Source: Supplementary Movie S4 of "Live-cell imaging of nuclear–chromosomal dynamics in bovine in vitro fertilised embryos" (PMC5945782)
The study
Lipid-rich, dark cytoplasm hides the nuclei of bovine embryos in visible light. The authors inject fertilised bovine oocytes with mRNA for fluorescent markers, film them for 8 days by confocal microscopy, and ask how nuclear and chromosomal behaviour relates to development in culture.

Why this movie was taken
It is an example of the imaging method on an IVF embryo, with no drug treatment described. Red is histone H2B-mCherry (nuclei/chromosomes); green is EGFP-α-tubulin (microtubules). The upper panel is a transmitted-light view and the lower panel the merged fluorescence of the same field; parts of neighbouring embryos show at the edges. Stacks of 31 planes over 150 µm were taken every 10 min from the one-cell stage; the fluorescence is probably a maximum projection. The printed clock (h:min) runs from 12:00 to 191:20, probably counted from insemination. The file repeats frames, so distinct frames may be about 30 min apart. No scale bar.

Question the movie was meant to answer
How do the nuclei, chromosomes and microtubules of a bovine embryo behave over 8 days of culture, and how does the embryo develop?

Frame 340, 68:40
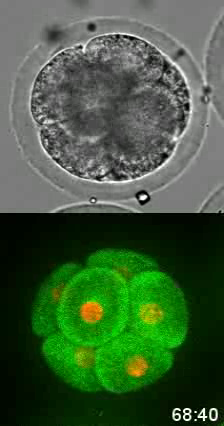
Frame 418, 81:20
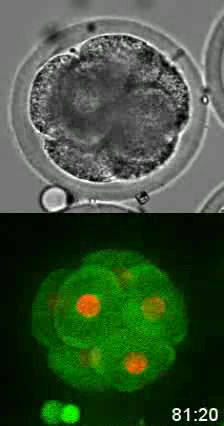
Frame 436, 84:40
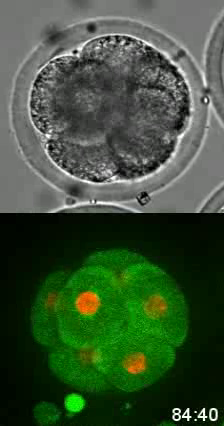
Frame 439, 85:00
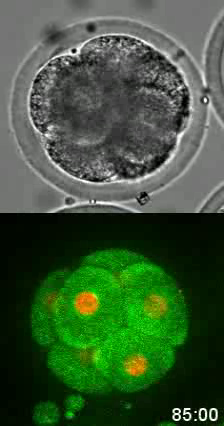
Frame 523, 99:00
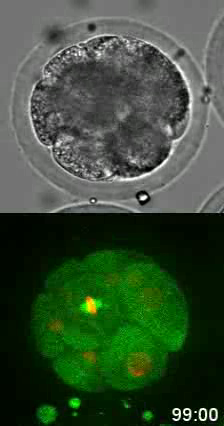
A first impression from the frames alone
The blastomere slowest to leave the long fourth cycle may be the ancestor of the cells later excluded and lost. Seen: this cell divides last of the visible six (107:40, against 96:20 for the first). Two nuclei on its side at 109:20 keep neighbouring positions through 114:40, 119:40 and 124:40, and these large-nucleus cells divide late in the fifth cycle (129:20 and 131:20). Cells on the same side bulge at 134:00-135:00, and two nuclei there shrink to bright compact bodies by 136:20-140:00. Inference: delay in one blastomere at about the time of genome activation predicts loss of its descendants two divisions later, although both fifth-cycle mitoses looked clean. The link rests on position between frames and is weakest at 131:20-136:20, when the nuclei move to the margin.

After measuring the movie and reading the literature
Slowest early cell likely produced two expelled cells
In one filmed cow embryo, the slowest of six visible cells at the eight-cell stage, about six hours behind its sister, probably gave rise to the first two cells that were squeezed out and condensed, which is two of its four granddaughters; one embryo cannot show that slowness predicts loss.

What could not be tested comes first. This is one embryo, the original 3D stacks are not available, and neither other movie gave a repeat (0 of 2). Whether slowness predicts loss is therefore open.

The timing seen by the first reader is real. The upper-right and lower-right blastomeres are sisters born at 51:00. The lower-right one divided at 101-102 h, the other four visible cells at 96:20 to about 99:40, and the upper-right one only at 107:40. It is the slowest of six; two of eight blastomeres are hidden.

Its two daughters are well separated and easy to follow. They divided at 129:20 and 131:20, last of the visible cells. Their fifth cycles lasted 21.7 and 23.7 h, against 20.0 to about 22.5 h for four cells of three other families. One is ordinary and the other slightly long, so most of their lateness was inherited from the single delayed fourth cycle.

Four nuclei of this family then lie at the right margin. At 134:00 one cell from each daughter is in a bulge. Their nuclei brighten and shrink, from 207 to 73 px by 137:00 and from 168 to 77 px by 140:00, with some rebounds on the way, while a control nucleus keeps its area. They fade over the next hours. Exclusion and condensation are seen; death is inferred. The other two granddaughters at first stay inside, but are lost to view by 133:40 and about 136:40, so their fate is unknown.

The ancestry is about 75% likely. It is weakest where nuclei jump 37 and 27 px in 20 min in a projection. A swap between sisters there would not change it; a hidden nucleus surfacing would.

Several results count against a wider reading. Compact bodies of unknown origin appear elsewhere from 142:20. In movie S2 an early bulging cell seems not to come from the slowest cell. Position alone could explain which cells left. No mis-segregation was seen in the three mitoses examined, but small errors would be missed.

The parts of the source paper that I read do not describe this; Figs 3 and 4 were judged by caption only. The nearest opened work, PMC5132229, reports in human embryos that cells from unequal cleavage, and some with delayed division, are excluded at compaction. What remains new is one traced bovine case with a near-ordinary cycle between delay and loss. A 3D lineage tree across the authors' embryos would test it.

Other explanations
1. Position, not ancestry: the most peripheral, most recently divided cells were expelled whatever their history. For: n = 1, both expelled cells are outer and newly divided, and two relatives lying deeper were not expelled with them. Against: both fall in 1 of 6 visible families. About 25%; compatible with the ancestry being right.
2. Misidentification: a hidden nucleus surfaced at 134:00 or 135:00. For: 37 px and 27 px steps in a projection. Against: continuity of brightness and of the local nuclear count. About 25%. A swap between B's two products would not change the ancestry.
3. Chromosome error in the slow family. For: documented in expelled human cells. Against: no laggard or micronucleus seen in the 3 mitoses examined (UR, A, B). But with 20-min sampling and a small projection my detection limit is unmeasured, and B's prometaphase figure at 130:40 is irregular. Cannot tell.
4. Imaging or injection stress. For: no un-imaged control embryo in the movie. Against: the paper finds no reduced blastocyst rate at its chosen settings. Low, not excluded for single cells.
5. Display artefact. Compression and intensity steps exist, but a control nucleus kept its area over 133:20-136:40. Low.
6. General cell loss: compact bodies of unassigned origin from 142:20 and more at 152-158 h. The slow family may supply only the first visible losses.

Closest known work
Nearest opened: PMC5132229 (passages), human embryos: daughters of directly unequally cleaving cells are excluded at compaction and may degenerate, and the authors say the same was seen with other abnormal behaviour including non-division or delayed division. Left as new: a traced bovine case in which a delayed cell divides twice, without visible segregation error, before 2 of 4 granddaughters are expelled.
PMC5575028 (passages): human cells from abnormal mitoses fail to join compaction and stay outside, with genome loss. Differs: a visible abnormal mitosis is the origin.
PMC10875028 (passages): review; non-dividing aneuploid primate blastomeres are excluded, citing Daughtry 2019. Differs: arrested cells. The original (PMC6396419) could not be opened.
PMC7571684 (passages): human; order of the fourth division relates to inner cell mass entry. Differs: position, not loss.
PMC10036495: bovine time-lapse; a term search for exclusion and asynchrony gave no match, not read in full. PMC9604948 and PMC5840315 (bovine asynchrony and blastomere heterogeneity): search openings only.

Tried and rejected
Rejected: that all descendants were expelled (2 of 4 were). Narrowed: that the fifth cycle was slow (A 21.7 h, inside the 20-22.5 h of four comparators; B 23.7 h, slightly longer). Rejected as cause of nuclear shrinkage: display gain or focus, since a control nucleus kept its area. Failed: automatic linking through 133:40-135:00, where jumps exceed the gate; that stretch rests on viewing each decoded frame. Failed: tracing ancestry in S2. Failed: finding mis-segregation in the slow family's mitoses; no positive case of a small laggard was tested, so this null is weak. Not run: a complete lineage tree of all six visible cells to 148 h.

